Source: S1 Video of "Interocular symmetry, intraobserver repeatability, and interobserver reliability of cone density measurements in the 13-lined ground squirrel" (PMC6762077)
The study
The authors image the retina of living 13-lined ground squirrels (about 85% of photoreceptors are cones) with a custom adaptive optics scanning light ophthalmoscope, and test how consistently five observers identify photoreceptors in the images.

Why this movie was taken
It illustrates the image sequences behind the still images used for counting. Animals are under inhaled isoflurane, with dilated pupils and eyelids held open. Imaging is non-confocal split-detection, in greyscale, with no label or dye; it shows the photoreceptor mosaic, in which rods cannot dependably be told from cones. Left panel, "Raw": the sequence as recorded. Right panel, "Registered": the same sequence after alignment to an automatically selected reference frame; black areas hold no image data. In the study 80–150 registered frames were averaged per image. The file has 150 frames. The individual animal, its seasonal state, the retinal location, the frame rate and the scale bar length are not stated for this movie.

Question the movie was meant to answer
How does the view of the photoreceptors behave over time in the raw recording, and how does it compare after registration?

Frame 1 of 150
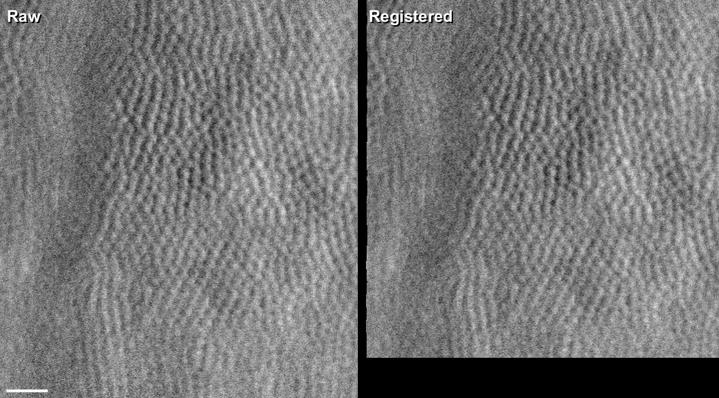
The system is the photoreceptor layer at the back of a living ground squirrel's eye, a tightly packed sheet of mostly cones. In each cell the outer segment captures light, the mitochondria-rich inner segment supplies its energy and proteins, and a synapse passes the signal inward. Split detection draws its contrast from light bent and scattered by the inner segments, so each small bright-and-dark unit is probably one inner segment, without revealing whether it is a cone or a rod.

The movie probes whether these cells, fixed neighbours in the tissue, can be followed while the eye moves. Anaesthesia suppresses voluntary gaze, but breathing and pulse can still displace the eye.

In this frame the mosaic is clearest as close-set rows in the central and upper field. It fades into a dim band and faint lengthwise streaks along one side, perhaps where an overlying vessel or other inner retinal tissue disturbs the light. Toward the bottom the inner segments are fainter and seem to merge into lengthwise streaks. Weak focus, or the directional contrast of split detection (PMC11325185), could blend stacked neighbours without any cell being elongated; one frame cannot exclude drift during the scan. Registration leaves the same cell pattern recognisable, but its lowest strip has no data. One frame cannot show movement, and single cells are noisy, which is why averaging is needed.

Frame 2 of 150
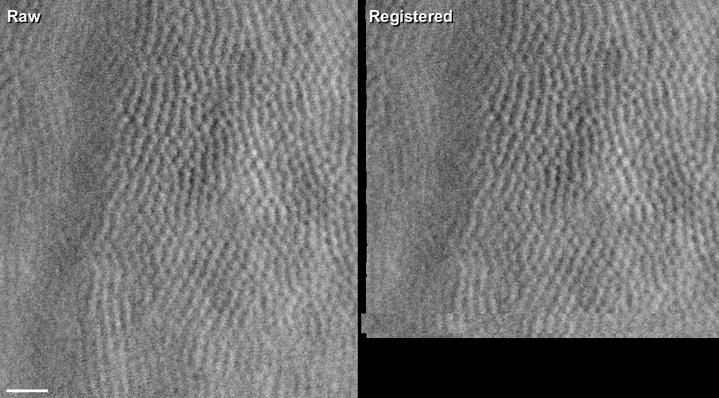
The photoreceptors keep their places as a stable sheet: the same bright cells and curving rows reappear in the central field with the same neighbours, and even the raw view has barely shifted. This fits cells held together by junctions with Müller glia at the outer limiting membrane, so no rearrangement is expected between successive frames. Small changes in the brightness of single inner segments are within the noise and do not indicate altered physiology.

Lower down, registration now retains less of the retina, and a narrow strip near its edge sits sideways against the rows above. The raw mosaic has no matching break, and its rows shift against one another by less than a tenth of a cell spacing during the scan. This is therefore a poor strip match rather than shearing tissue or a lurch of the eye. The lengthwise streaks recur at nearly the same place, so a one-off drift is an unlikely cause; scan distortion or local tissue optics could explain them.

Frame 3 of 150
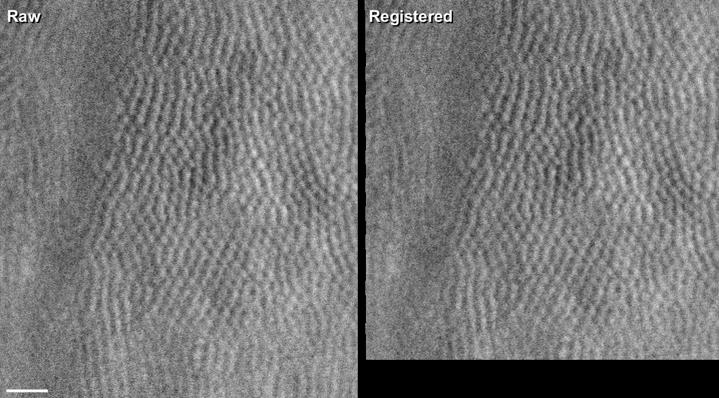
The photoreceptor sheet did not visibly change: the bright inner segments in the centre, the curving rows around them and the dim band alongside keep the same mutual arrangement, and the raw view has hardly moved. The anaesthetised eye was therefore nearly still between these two frames, and any pulse or breathing motion was too small to see.

Registration now recovers more of the lower mosaic, and the sideways strip at its edge is gone. Sheared tissue would not be expected to realign so neatly, so this supports a poor strip match in the previous frame.

The lengthwise streaks lie beside the same cells for a third time, which makes random drift still less likely. Split detection emphasises intensity differences along one axis, so inner segments stacked across that axis may merge into stripes where focus is weak. That is a guess; a repeatable scan distortion remains possible.

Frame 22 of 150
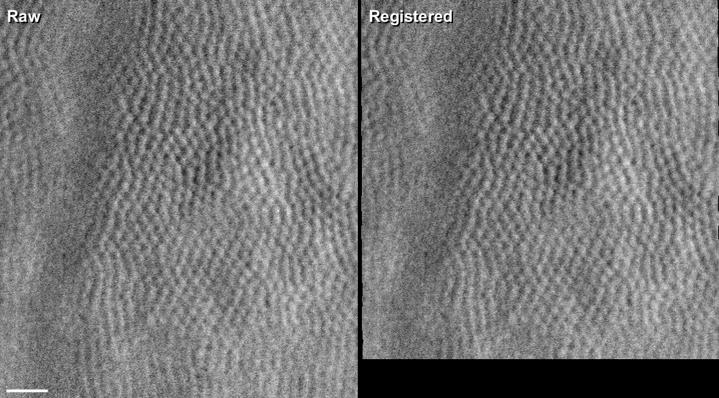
The photoreceptors keep their neighbours across this longer interval: the dark cluster, the bright group beside it and the curving rows of inner segments return in the same arrangement. The eye carries the whole sheet slowly away from the dim-band side until about frame 18, by just under half a cell spacing, and then starts back. On top of this the sheet wobbles lengthwise by roughly a quarter of a spacing, with turns near frames 7, 13 and 20. A slow swing with a faster wobble could suit breathing and pulse, both of which move the retina in anaesthetised mice (PMC7556865), but without a frame rate or vital signs that is a guess. The cells move together without rearranging, and the no-data margins of the registered view widen and narrow as alignment cancels the motion.

The lower registered strips zigzag or part in a few frames, including 5, 8 and 17, while the raw cells stay continuous. Inner segment contrast is weak across the field for the first ten frames or so and then recovers, so slight focus change or an uneven tear film is likelier than altered cells.

Faint rows now show on the far side of the dim band. This suggests that the mosaic continues there and favours an overlying vessel or other tissue degrading the view over missing photoreceptors, though this movie cannot identify the structure.

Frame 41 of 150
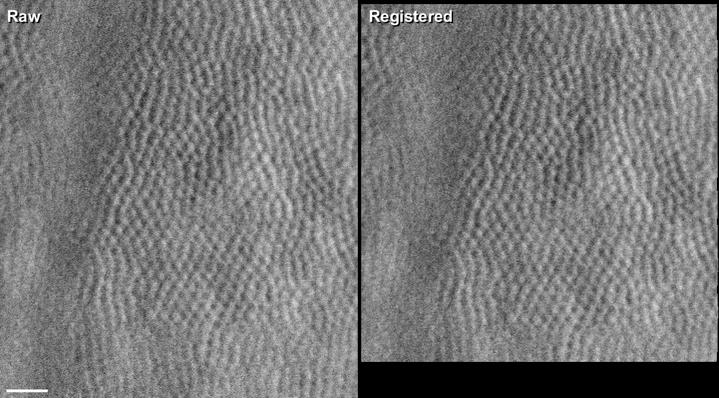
The photoreceptor sheet stays intact while the eye carries it slowly: the dark and bright patches and the curving rows of inner segments keep their mutual arrangement. The sheet reaches its dim-band side near frame 25, then swings to the opposite side by about 39, a little under half a cell spacing in all. Over the same frames it travels further lengthwise, by more than half a spacing, which opens the no-data margin at the top, and the quicker lengthwise wobble of six or seven frames continues. The gradual sideways motion suits breathing or slow drift rather than a saccade.

Near frame 25 inner segment contrast falls sharply, most of all low in the field, and the lower registered mosaic breaks into displaced strips split by a thin gap. It breaks again at frames 39 and 40, although the raw cells are then crisp. The raw sheet is continuous each time, again indicating mismatch rather than torn tissue, and weak contrast cannot be the whole cause. The raw rows show slight lengthwise squeezing during the scan at 25 and 39, which may open the gaps, but no sideways shear. Repetitive packing probably does the rest: similar neighbours make a strip ambiguous. Including such a frame would blur the average and could mislead counting.

The dim band holds its place beside the same cells, consistent with a fixed retinal structure rather than a passing tear-film disturbance.

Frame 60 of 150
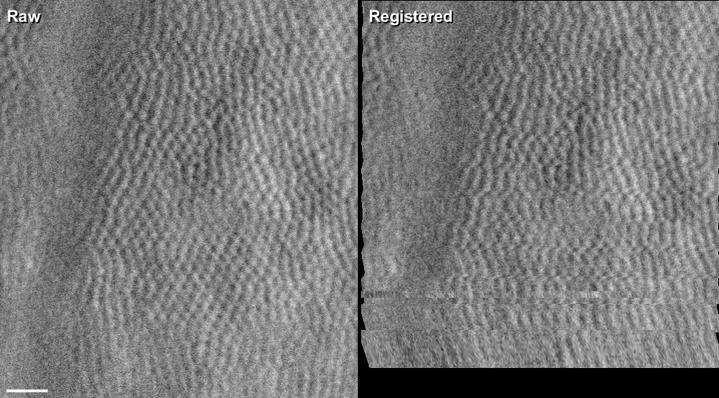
The photoreceptor sheet remains intact while the eye carries it back: the no-data margin returns to the side beside the dim band, peaks near frame 52, then narrows. The swing covers a little under half a cell spacing, and this turn comes about 25 frames after the last one on that side. That suggests oscillation around a rest position, as breathing might cause, rather than steady drift, though one interval cannot establish a period. Inner segment contrast dips near frames 48–50 as the sheet nears this turn, as it did near frame 25, so the same motion may also carry the retina slightly out of focus.

Registration fails low in the field several times, in wavy rows at frame 43, in displaced strips at 45, 49 and 53, and again in the current frame, where strips cut across the rows and the cells below look slanted. The raw sheet is continuous there, so torn tissue remains unlikely. The ragged side margins show that strips received different sideways corrections, yet the raw rows carry hardly any sideways distortion at 43 or 60. Ambiguous matching of similar neighbours is therefore likelier than sideways eye movement during the scan.

The dark and bright patches persist among the same cells through these shifts, so they probably reflect fixed local optics or structure rather than changing activity.

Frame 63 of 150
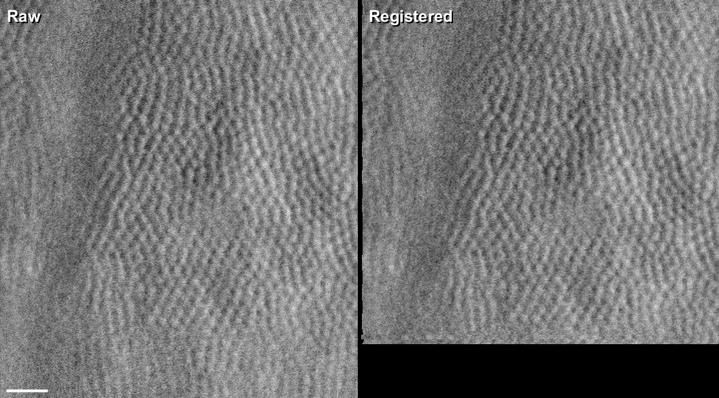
The eye slides the photoreceptor sheet lengthwise by about a third of a cell spacing over these few frames, one stroke of the quicker wobble, while its sideways position hardly changes. The dark cluster, the bright group beside it and the curving rows of inner segments stay with the same neighbours. The displaced lower rows line up again, break once more nearer the bottom edge, then end in a clean but shorter mosaic. The false slant of the lower cells leans one way in the first break and the opposite way in the second, while the raw cells there stay faint and show no matching tilt. Lengthwise motion during the scan may disturb the match, but it would not lean the cells sideways, which points to strips matched to the wrong neighbours.

These lower inner segments are persistently faint, perhaps because the curved or tilted retina carries them out of best focus. Registration now omits the lowest ones, so fewer frames would contribute to their average and they would be harder to identify than the central cells.

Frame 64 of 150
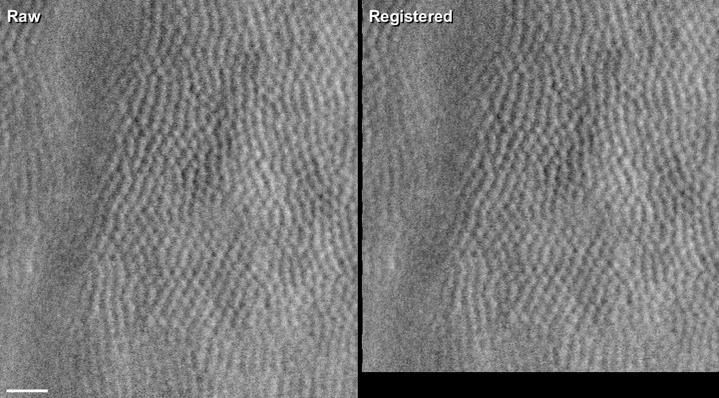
The photoreceptor sheet did not visibly change. The dark cluster, the bright group beside it and the curving rows of inner segments keep the same neighbours, and any raw displacement is well under a cell spacing, so the anaesthetised eye was nearly still.

The difference lies in how much of the sheet can be matched. Registration regains several lower rows, which continue from the cells above without a break or false slant, although the last strip is still missing. The raw view shows these cells in both frames, so their brief absence reflected failed matching rather than lost photoreceptors. They remain faint, probably hovering near the limit at which noise hides the irregularities that identify each strip. Their omission is therefore intermittent, so averaging many frames should still recover them, though with fewer contributions than the central cells receive.

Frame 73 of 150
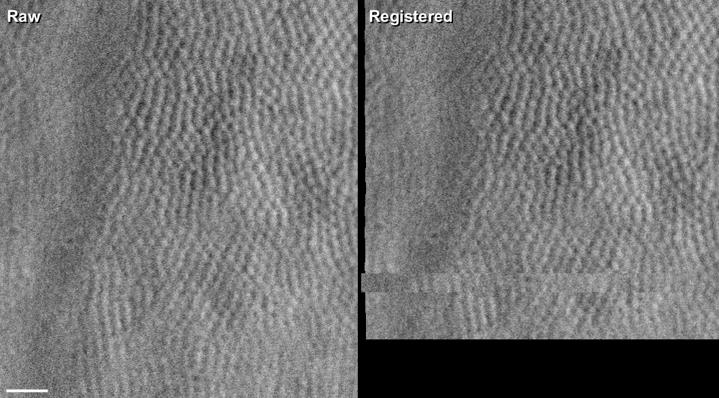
The anaesthetised eye carries the photoreceptor sheet lengthwise, down and away from the top margin, by about half a cell spacing between frames 67 and 72, the largest lengthwise stroke so far. Sideways it moves slightly one way, then back past its starting offset, by about a third of a spacing. A sliver of missing data appears briefly on the side opposite the dim band, then a wider margin opens beside it. This return to the dim-band side follows those near frames 25 and 52, so the swing recurs roughly every 25 frames and breathing becomes a better, still unproven, candidate. The dark cluster, bright group and curving rows keep their neighbours throughout, so the movement is of the eye rather than of cells.

Partway through, registration leaves a thin gap across the lower mosaic, where adjoining strips were shifted apart. In the current frame a single strip lies sideways, with faint, poorly resolved rows, while the inner segments above and below it line up well. The raw sheet is continuous both times, so neither is a tear. The raw lower cells have also lost contrast by the end, as they did near frames 25 and 50 at the same phase of the swing. A focus change linked to the motion is therefore a likely cause, rather than a change in the cells.

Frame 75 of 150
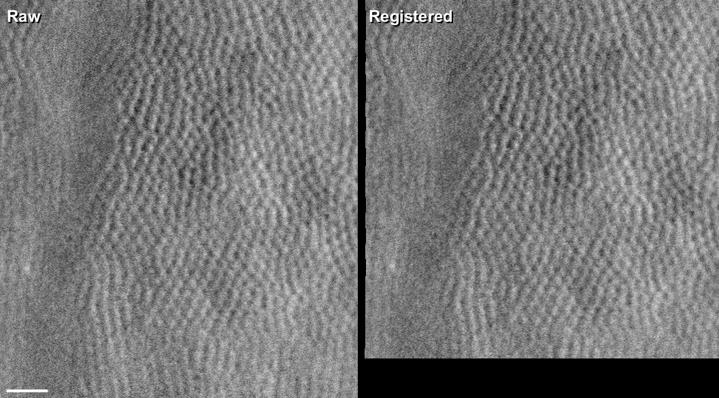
The photoreceptor sheet stays in place while the view of its inner segments sharpens across the field. The dark cluster and bright group keep their neighbours, and the raw offset changes by less than a cell spacing. The lower registered cells first slip into displaced strips while the raw cells there are faint. In the current frame the raw inner segments stand out again and registration follows them as a continuous mosaic further down. Here weak signal probably contributes to the mismatch, although crisp frames such as 39 and 43 failed too, so it is not the only cause.

Curving rows also become clearer on the far side of the dim band, strengthening the case that photoreceptors continue beyond it, while the band itself stays poorly resolved. Because contrast improves on both sides together, a shared optical change is likelier than a cellular response. This is the third dip to end as the sheet turns back from its dim-band side, which favours slight eye movement along the beam, with breathing perhaps, over a tear film evening out by chance. The movie does not measure either.

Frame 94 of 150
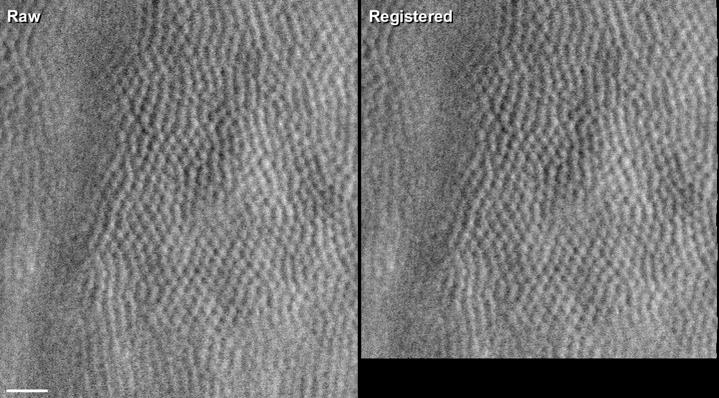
The anaesthetised eye carries the photoreceptor sheet away from the dim-band side by a little under half a cell spacing, mostly early in the interval, then holds it nearly still sideways. The no-data margin beside the dim band closes and a thin one opens opposite, where it stays. Lengthwise the sheet keeps wobbling by roughly a third of a spacing, turning near frames 81, 87 and 94. This quicker rhythm of six to seven frames, present since the start, rides on the slow swing, so two drives are likely. Breathing and pulse are natural guesses, but a pulse faster than the frame rate could also appear slowed. The dark cluster, bright group and curving rows keep their neighbours throughout.

Inner segment contrast dips across the whole field near frame 81, then returns, again suggesting shared optics rather than a cellular response. During this dip registration still yields a nearly continuous mosaic, whereas the lower strips scramble slightly later, after the raw central cells have regained contrast. Weak signal across the field therefore does not by itself predict mismatch; local faintness, repetitive packing and small motion during the scan may combine. The lower cells realign soon afterwards and stay largely continuous, confirming that the tissue itself is intact.

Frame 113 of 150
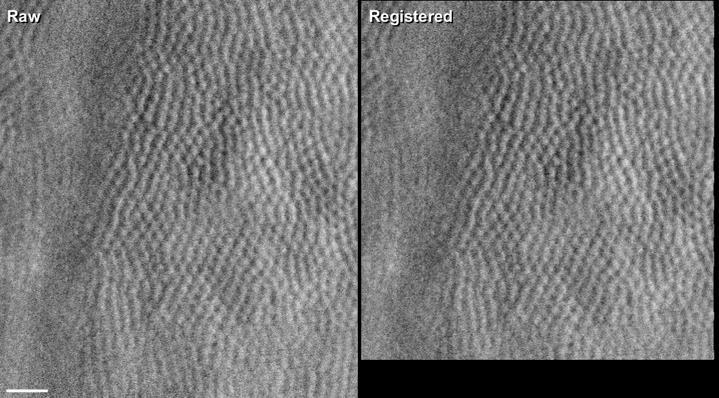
The anaesthetised eye swings the photoreceptor sheet toward the dim band, then back past its starting offset, by about two thirds of a cell spacing. Lengthwise it travels about as far, down to a turn near frame 98 and back up by 108. The no-data margin beside the dim band opens early, is widest about a third of the way through, closes, and gives way to a wider margin opposite. The dark cluster, bright group and curving rows keep their neighbours throughout.

The turn on the dim-band side near frame 99 follows those near 26, 51 and 75, so the swing recurs about every 24 to 25 frames. Four regular turns strengthen the case for breathing, though without a known frame rate or a respiration record they cannot prove it. Inner segment contrast dips at frames 96–98, again as the sheet nears this turn, so one motion probably both shifts the retina and defocuses it.

During that dip the lower registered mosaic stays continuous. Its strips slip sideways later, near frame 110, when contrast is about average and the raw sheet is continuous. The cells then realign. Faintness is thus neither necessary nor sufficient for mismatch, and similar neighbours probably contribute.

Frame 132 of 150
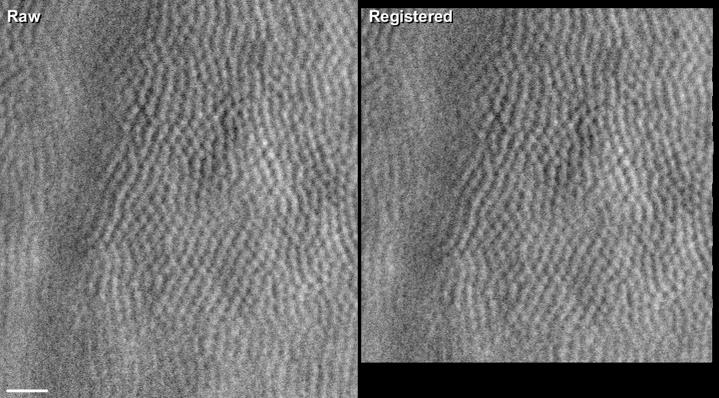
The anaesthetised eye now carries the photoreceptor sheet along the dim band as well as across it. From about midway, a no-data margin opens along the top of the registered view and reaches about three quarters of a cell spacing by the end, more than the quick lengthwise wobble explains. The raw dark cluster and the cells beside the band ride upward together, keeping their neighbours.

The sideways swing continues: the margin opposite the dim band narrows, nearly closes around frames 123–126, then reopens. That turn falls about 25 frames after the last one, fitting the rhythm and breathing, and inner segment contrast dips just before it, at 120–122, as at earlier turns. But the swing is weaker and never exposes the dim-band side, so a slow drift is probably adding to it.

As the lengthwise shift begins, the lower registered strips scramble at frame 123, then part along a thin gap at 126, while the raw inner segments stay continuous. At 126 the raw rows are squeezed lengthwise by about a quarter of a cell spacing from top to bottom, so that gap probably reflects real motion during the scan. The sideways scramble has no raw counterpart large enough to explain it, leaving faint, similar neighbours as the likelier cause. The mosaic then realigns, so the tissue is intact.

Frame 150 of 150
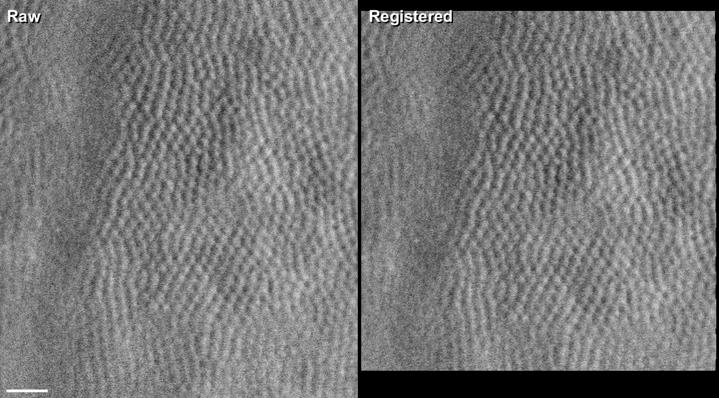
The anaesthetised eye swings the photoreceptor sheet slightly further from the dim band, then back, by about half a cell spacing. The no-data margin opposite the dim band is widest around frames 139–143 and narrows by the end. This turn comes roughly 25 frames after the one near frame 115, and a contrast dip near 146 again accompanies the return, fitting the earlier rhythm and breathing as its likely but unproven source. The top margin widens and narrows with the quicker lengthwise wobble, with turns near frames 135, 141 and 149, but never closes. The lengthwise offset therefore probably includes slow drift rather than belonging entirely to either cycle; in this species eye drift varies with the depth of anaesthesia (PMC4793898).

At frame 133 registration fails across much of the lower half: displaced strips and a false slant replace the rows, although the raw cells are continuous and of average contrast. The mosaic is restored at once, and apart from a thin gap near 146 the lower rows stay mostly continuous, even as their inner segments fade and sharpen again. Faintness alone need not cause mismatch.

Across the movie, the dark cluster, bright group and curving rows kept their neighbours: the mosaic is stable while eye motion and optics change. Registration removes most displacement and makes averaging possible, but counts near the edges and low in the field rest on fewer or less reliable matches. Cells within the dim band remain unresolved.

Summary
The photoreceptor layer is a packed sheet of mostly cones, which turn light into neural signals. Junctions with Müller glia are known to hold the cells in place. Split detection reveals mainly their inner segments, which supply the light-sensitive outer segments.

Across all 150 frames the sheet kept its arrangement: the dark cluster, the bright group and the curving rows always had the same neighbours. The anaesthetised eye carried it as a unit, over a total range of slightly more than one cell spacing sideways and about one and a half lengthwise. Two rhythms are superimposed. A slow, mostly sideways swing turned on the dim-band side near frames 26, 51, 75, 99 and 124, about every 24 frames. A smaller lengthwise wobble recurred every six to seven frames. Breathing and pulse are plausible drives, unproven without a frame rate or vital signs. From about frame 120 the sheet also shifted lengthwise and had not returned by frame 150, and late in the movie it stayed further from the dim-band side, probably a slow drift. Inner segment contrast dipped near frames 25, 50, 73, 97 and 121, close to the dim-band-side turns, so a focus change linked to the same motion is a likely cause. No cell visibly moved relative to its neighbours, appeared or disappeared.

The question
The movie answers this clearly for the central mosaic and partly elsewhere. In the raw recording the cells sway together, drift slightly and vary in contrast. Registration cancels most of that displacement, and its shifting no-data margins record the correction (frames 1, 22, 94 and 150).

Low in the field, registration sometimes scrambles, parts or omits strips of cells while the raw sheet stays continuous (frames 2, 43, 60, 73 and 133). It then recovers (frames 3, 64 and 75). Faint signal contributes at most modestly: some failures occur in crisp frames (39 and 43), and the dip at frames 96–98 brought none. Raw rows distort by no more than about a quarter of a cell spacing during a scan, chiefly lengthwise. That may open some gaps (frame 126) but does not match the sideways scrambles, for which similar neighbours are the likeliest cause. Registration does not remove noise or contrast changes. The averaged image and the observers' counts are not shown, so their reliability cannot be judged here.

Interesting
1. A dim band keeps its place beside the same cells, with faint rows beyond it (frames 22 and 75). An overlying vessel or other inner retinal tissue may spoil the view, or cells within the band may be abnormal or missing. I am moderately confident that it is a fixed retinal feature, but not of its identity. Focusing through the retina, motion-contrast imaging for blood flow and OCT or histology would test this.

2. Dark and bright patches spanning many inner segments persist throughout (frames 1 to 150). They could reflect local cell tilt, structure or overlying tissue, or the coarse background in split detection that has been attributed to the retinal pigment epithelium (PMC11325185). Persistence is certain, its cause is not. Changing the beam's entry point in the pupil and the split direction, then matching the site to histology, could separate these.

3. The slow swing and the contrast dips share a period of about 24 frames, while the lengthwise wobble repeats about every 6.7 (frames 1–150). Breathing and pulse could drive them; I have moderate confidence in breathing and low confidence in pulse, since a fast heartbeat could be undersampled. Recording respiration and pulse with frame times, and changing the ventilation rate, would test it.

